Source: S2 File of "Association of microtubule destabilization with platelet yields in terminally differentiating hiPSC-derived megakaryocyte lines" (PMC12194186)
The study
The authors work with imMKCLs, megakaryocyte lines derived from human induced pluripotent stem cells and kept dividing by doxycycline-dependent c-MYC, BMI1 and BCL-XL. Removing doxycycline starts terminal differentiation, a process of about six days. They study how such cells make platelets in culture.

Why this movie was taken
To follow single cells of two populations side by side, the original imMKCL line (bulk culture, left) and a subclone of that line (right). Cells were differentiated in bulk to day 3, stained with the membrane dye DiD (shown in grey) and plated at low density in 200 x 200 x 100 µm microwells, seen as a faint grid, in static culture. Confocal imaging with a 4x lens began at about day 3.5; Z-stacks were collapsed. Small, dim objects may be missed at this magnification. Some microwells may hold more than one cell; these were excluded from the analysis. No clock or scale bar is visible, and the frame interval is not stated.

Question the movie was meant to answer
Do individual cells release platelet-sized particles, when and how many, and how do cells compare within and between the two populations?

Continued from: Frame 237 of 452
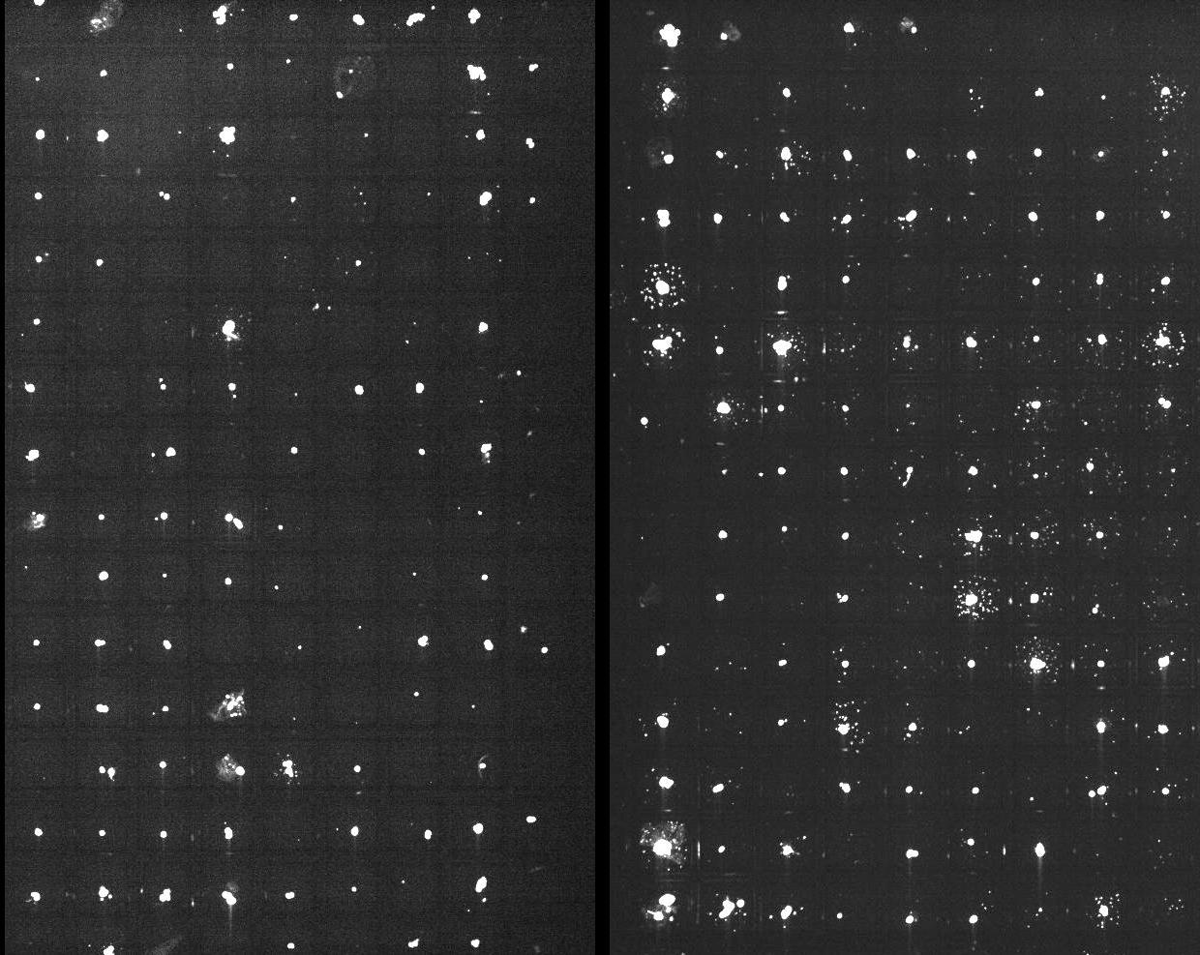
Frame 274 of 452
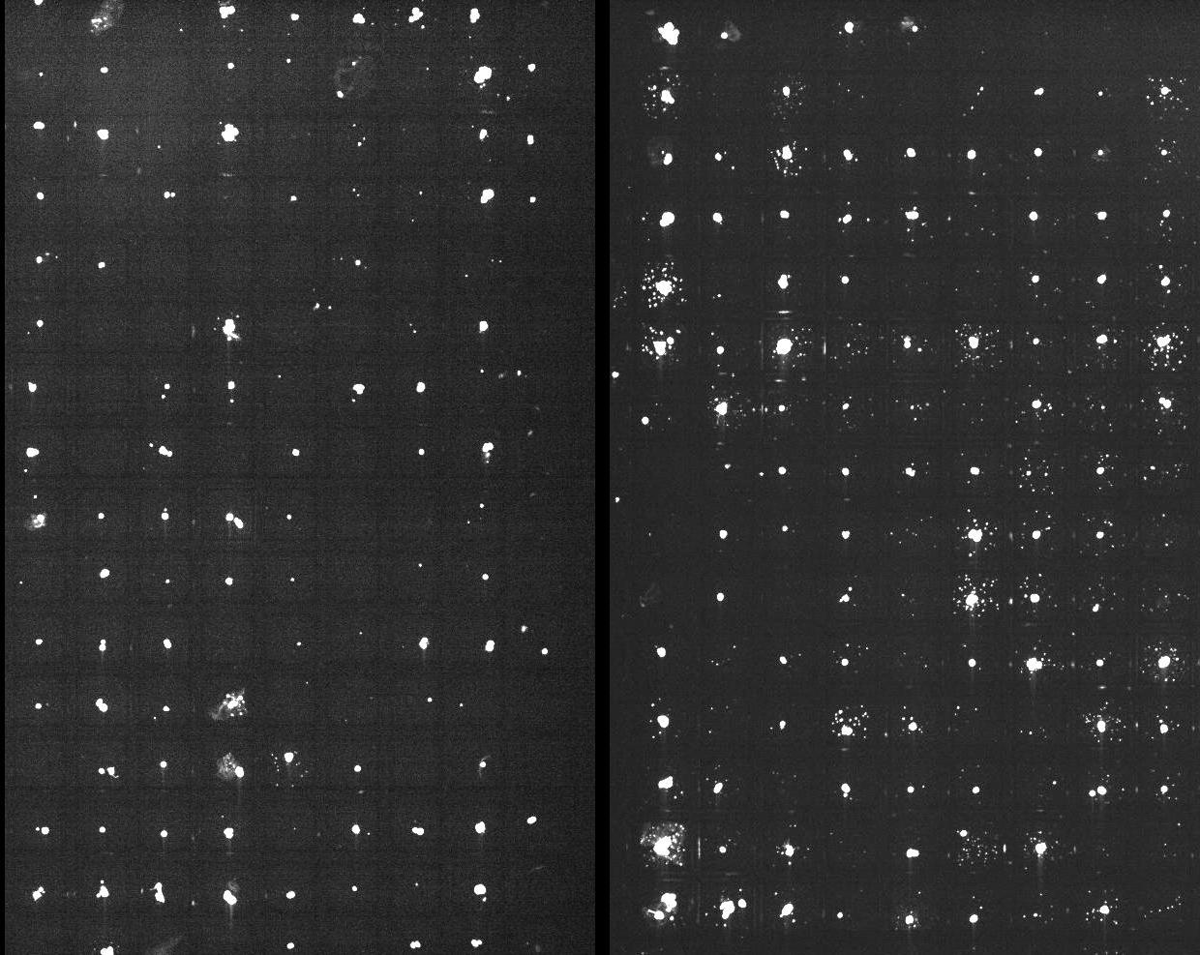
Platelet-sized release keeps recruiting new subclone megakaryocytes, while process extension yields few free particles. In the fifth column of the eighth row, the curved shaft curls into a loop and draws back into a compact body by mid-interval; the cell then lengthens and rounds once more, leaving little debris. A fourteenth-row, third-column cell meanwhile holds several radiating processes until about frame 270 and begins to withdraw them, with only a few particles around it. Elongation here is probably reversible cytoskeletal remodelling and need not end in release.

The first-column cell of the second row fills its well within about ten frames at the start. The sixth-row, sixth-column cell instead builds its DiD-positive cloud gradually. Later, particles surround the third-column cell of the second row and the outer cells of the eleventh and twelfth rows. In the fourteenth row the seventh-column cell sheds a halo, and particles then accumulate in the sixth-column well next to it. The small body in that well keeps its size and lies apart from the particles, so drift from the neighbour is as likely as its own release.

In the bulk line a large lobed clump near the upper inner corner gains a few coarse particles, and the row-thirteen cell keeps its irregular processes. The two earlier shedders are compact bodies among sparser particles, consistent with limited episodes followed by particle loss.

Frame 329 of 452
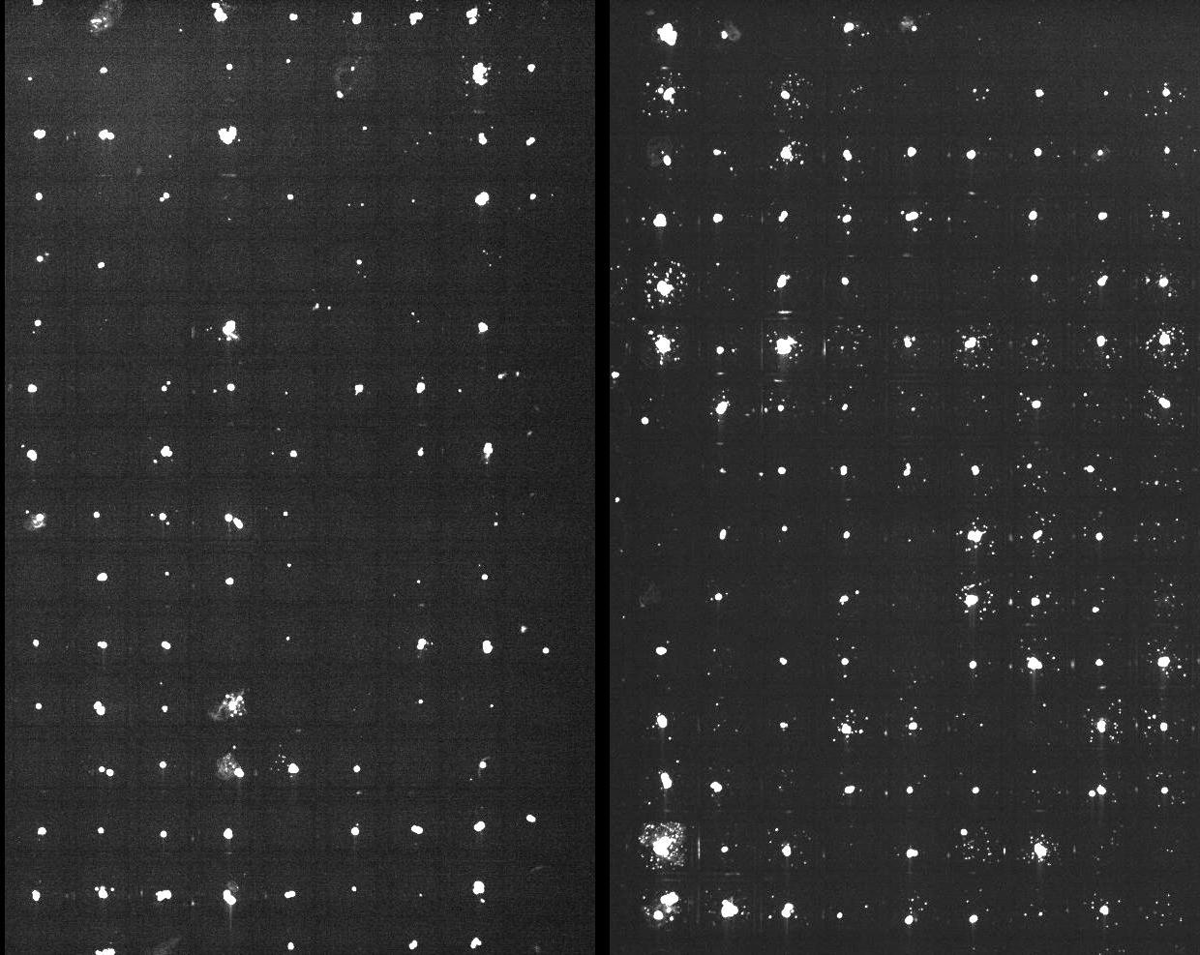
The subclone's wave of shedding slows over this stretch, and loss or clumping of particles already released comes to dominate. Early on, the paired bodies at the outer end of the seventh row still build a cloud, densest near frame 288. The fourteenth-row, third-column cell finishes withdrawing its radiating processes and is then ringed by a sparse halo, so process-bearing cells can shed modestly. After that I see little new release beyond a small increase around the fourteenth-row, seventh-column cell. Clouds thin around the seventh-row, second-column cell, the sixth-column pair in rows nine and ten, and the outermost second-row cell, while those in the first column persist. Perhaps the readiest cells have spent their membrane reserve, though many compact cells remain that could still release.

The fifth-column, eighth-row megakaryocyte extends a process again by about frame 282, holds it bent for over thirty frames, then shortens without a cloud. This repeated cycle supports reversible, probably microtubule- and actomyosin-driven remodelling in a cell that is very likely alive.

Sparse particles appear in the second row's fourth well, beside a shedding neighbour and with no bright cell of its own, again fitting drift across walls.

Bulk cells remain largely intact. The row-thirteen cell draws in its irregular processes, with only a few faint particles beside it, and the earlier shedders show no clear second episode.

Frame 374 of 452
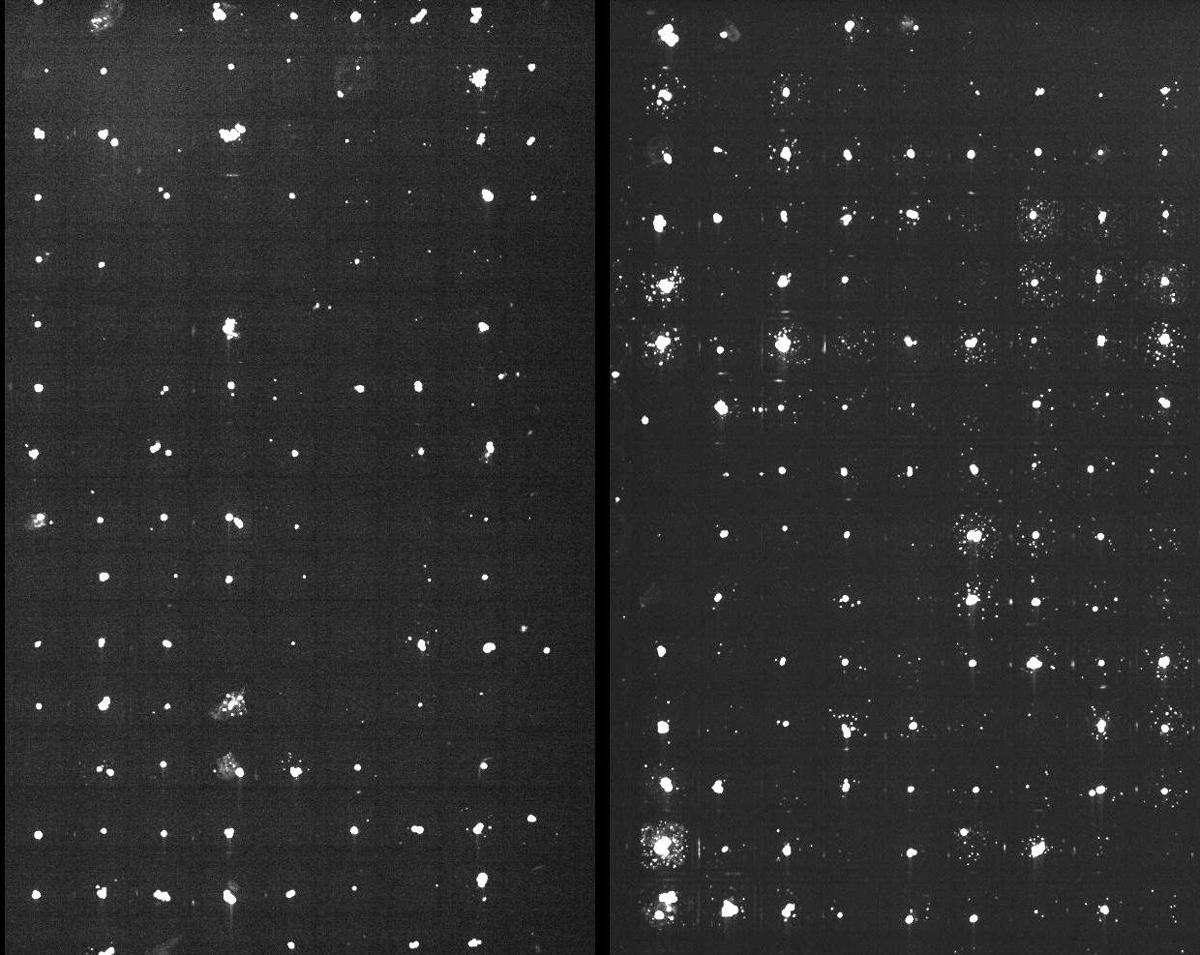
Abrupt shedding resumes in the subclone, so the slowdown I described was a lull and not the end of release. Two megakaryocytes with compact bodies burst in neighbouring wells of the seventh column. The fifth-row cell fills its well with fine DiD-positive particles at about frames 346 to 350, and the fourth-row cell follows roughly ten frames later. Each keeps its central body, the fourth-row one somewhat smaller than before and the fifth-row one no smaller, so much of the cell can survive a well-filling burst. The close timing could reflect a local signal or chance. Both clouds thin afterwards, the older one further.

The outermost fifth-row cell sheds a small halo near the start and a finer one at the end, and the sixth-column cell of row nine, which had shed before, fills its well again from about frame 356. Two other fourth-row cells are irregular with a few fragments, a more limited output.

In the bulk line, one of two touching cells in the third row, second column extends a long, flexible shaft at about frames 334 to 341 and withdraws it completely by 343 without a cloud, so reversible proplatelet-like extension is not special to the subclone. An inner-side cell in row fourteen sheds a brief halo near frame 340, and a seventh-column cell in the lower half gains only scattered particles. Other clumps loosen or separate, confirming multi-cell wells.

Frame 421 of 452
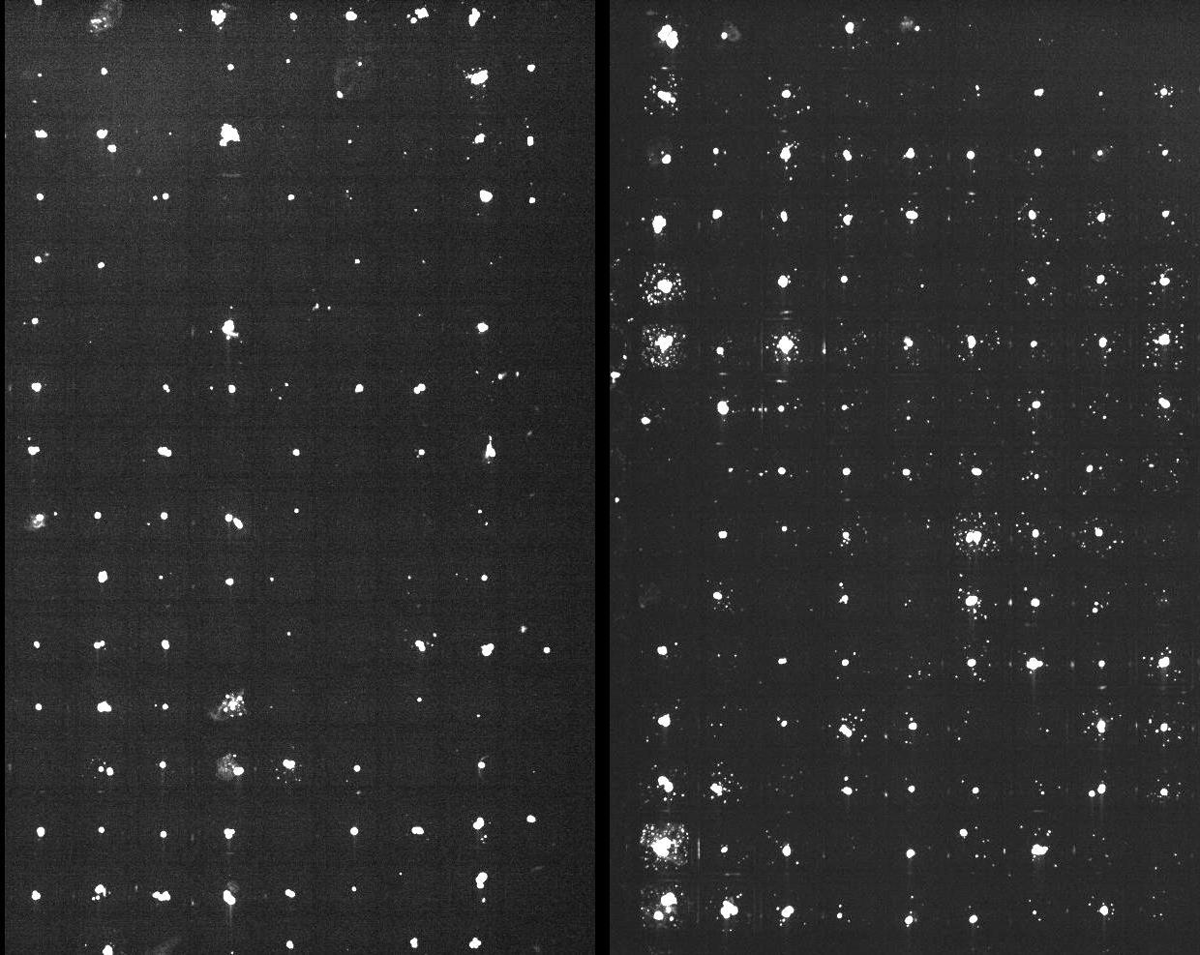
Release in the subclone continues, mostly as small, local episodes, with one large exception. The clumped cells in the first column of the sixth row, whose well had held a steady cloud, burst again from about frame 380, and the resolvable particles roughly double. Clumped cells there may be shedding in turn, or one may be releasing membrane in stages; the neighbouring fifth-row well simply stays filled.

Elsewhere the tenth-row, second-column megakaryocyte, compact at first, sheds a modest halo of DiD-positive particles early, then keeps a compact body with few particles. The ninth-row cells of the eighth and fourth columns follow with sparse halos, and the second-column cell of row thirteen disperses particles from about frame 408. These later cells probably mobilise only part of their membrane reserve, or have less of it, though apoptotic blebbing remains possible. The sixth-column pair in row nine stays densely surrounded.

The two seventh-column bursts thin markedly around surviving bodies, showing again how briefly a full cloud lasts. The irregular fourth-row, fifth-column cell is compact again with few fragments, suggesting it had not broken up terminally.

Bulk cells produce no comparable burst. Two bodies in one well come together, and the cohesive remnants persist.

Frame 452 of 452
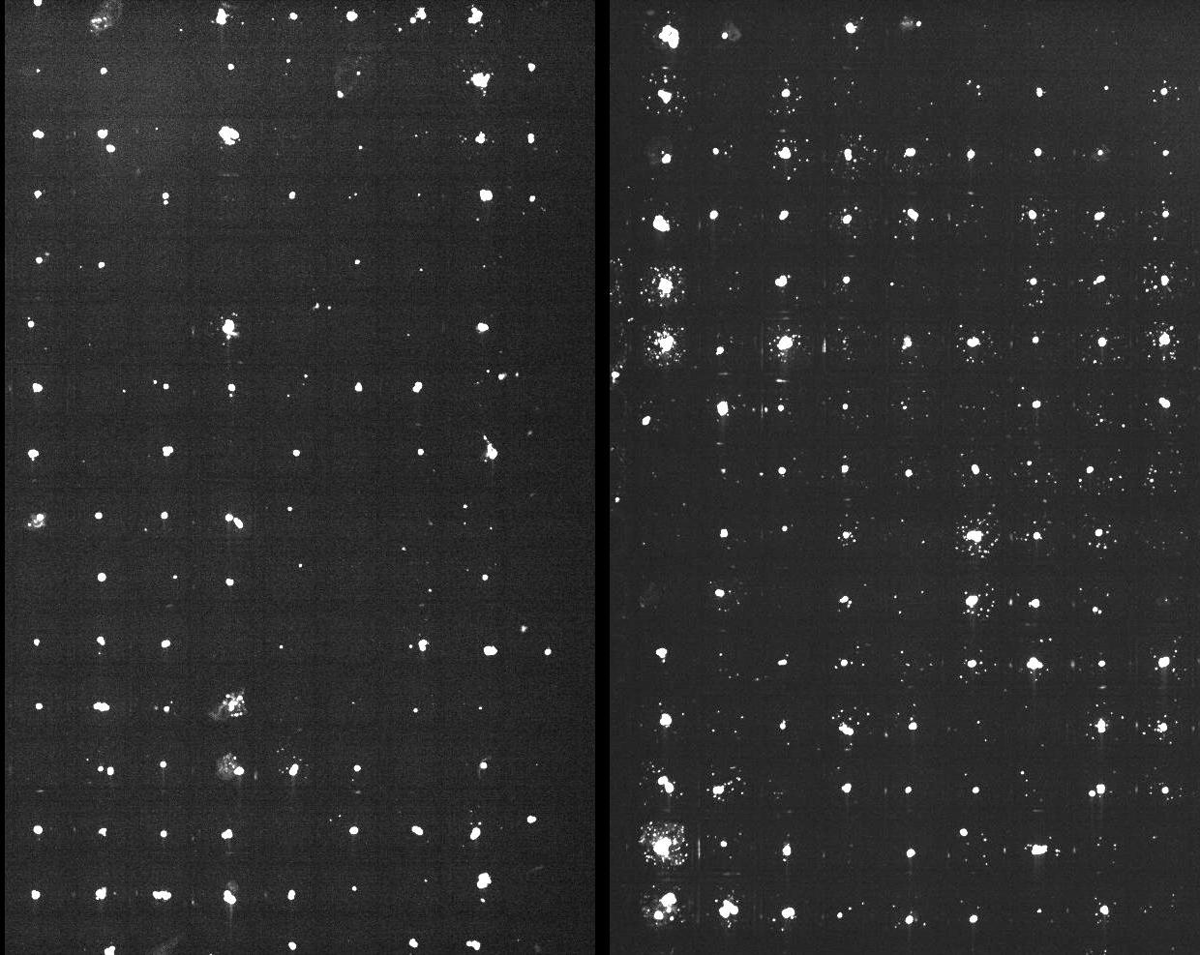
Platelet-sized release in the subclone is still under way as the movie ends, but as modest episodes. At about frame 445 the fourth-column megakaryocyte of row three, compact until then, surrounds itself with DiD-positive particles within a couple of frames. A few frames later the cell below it in row four, which had burst near frame 99, sheds a fresh fine halo. A compact body that sheds again so late probably kept membrane and working cytoskeleton, so it need not be a spent nucleus, though a hidden second cell or particles drifting over the wall from row three could contribute. The third-column neighbour, the first cell to fragment on camera, keeps an unchanged sparse ring of particles, and the sixth-row, sixth-column cell likewise shows no clear new release.

The late cloud in row thirteen thins around its surviving body, while the dense first-column clouds persist.

Bulk cells show no new burst: most stay compact, one lobed clump tightens, and the earlier shedders keep only sparse particles. Thus release differs widely between cells and is more frequent in this subclone, but the dye leaves open how many of these particles are functional platelets.

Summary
Megakaryocytes freed from c-MYC, BMI1 and BCL-XL mature, and in this system some then shed DiD-labelled membrane as particles. At frame 1 (about day 3.5) most cells in both populations are compact, with a few subclone wells already particle-filled. One subclone cell fragments at frame 13, and six more wells fill by frame 109. Release then spreads and recurs through about frame 290, lulls, resumes with two neighbouring bursts near 350, and continues as mostly modest episodes to 452. Many clouds appear within one to three frames, suggesting abrupt breakup of stored membrane, while others build over tens of frames. Bright bodies usually remain with little or no loss of visible size, and many clouds then thin, probably through clumping, lysis or drift. Some cells in both populations extend and retract shafts. Most bulk cells stay intact, but one bursts fully at frame 223 and a few shed small or brief halos. Megakaryocytes are known both to shed from proplatelets and, in emergencies, to rupture and release many platelets at once (PMC7708911); here both slow extension and sudden release occur. The frame interval is not stated, so durations are unknown.

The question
The movie answers partly. Individual wells clearly release small particles, asynchronously, and many cells remain compact to the end. Within the subclone, output ranges from none visible to a filled well. Between populations, release is more frequent in the subclone: roughly 36 of about 94 occupied wells show a new cloud or halo, against about 5 of some 70 in the bulk line (frames 92, 223, 226, about 246 and 340). The bulk burst at 223 is as sudden and nearly as rich as those in the subclone, so the difference is in how many cells shed, not in whether they can. The two cultures may also differ in maturity or survival. Absolute particle numbers cannot be read: small ones may be missed, some bursts fade within ten frames, particles seem to cross walls, and some wells hold several cells. DiD cannot separate platelets from apoptotic fragments.

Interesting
1. Some wells shed again: the tenth row, sixth column (about 75 and 138), the bottom row, eighth column (98 and a denser burst at 147), the ninth row, sixth column (91, 163, 356) and the fourth row, fourth column (99 and 448). A megakaryocyte may spend its membrane in stages. Sure of recurrence, unsure of a single source, given possible partners or drift. Test: verified single-cell wells at higher magnification, with a nuclear dye and a caspase or annexin V reporter.

2. Extension is reversible and only loosely tied to release. The fifth-column, eighth-row subclone cell extends and retracts repeatedly (about 40, 237, 282 to 316) without a cloud, and a bulk cell does so within ten frames (334 to 341). A branched subclone cell, however, rounds up and later bursts (132), and a spiky one ends with a sparse halo (about 285). In a higher-magnification movie of the same study, finger-like processes briefly precede a burst. Fairly sure of the shape changes. Test: live tubulin and actin imaging, with microtubule or myosin inhibitors.

3. Neighbouring wells sometimes burst close together (sixth column, rows nine and ten; first column, rows five and six; seventh column, rows four and five). Among 14 adjacent pairs of shedding wells, 5 began within 16 frames of each other, where shuffled times give about 1.3. Released factors might prompt neighbours, but drift counted as release could mimic this; confidence is low to moderate. Test: repeat with more wells, then add conditioned medium or isolate wells.

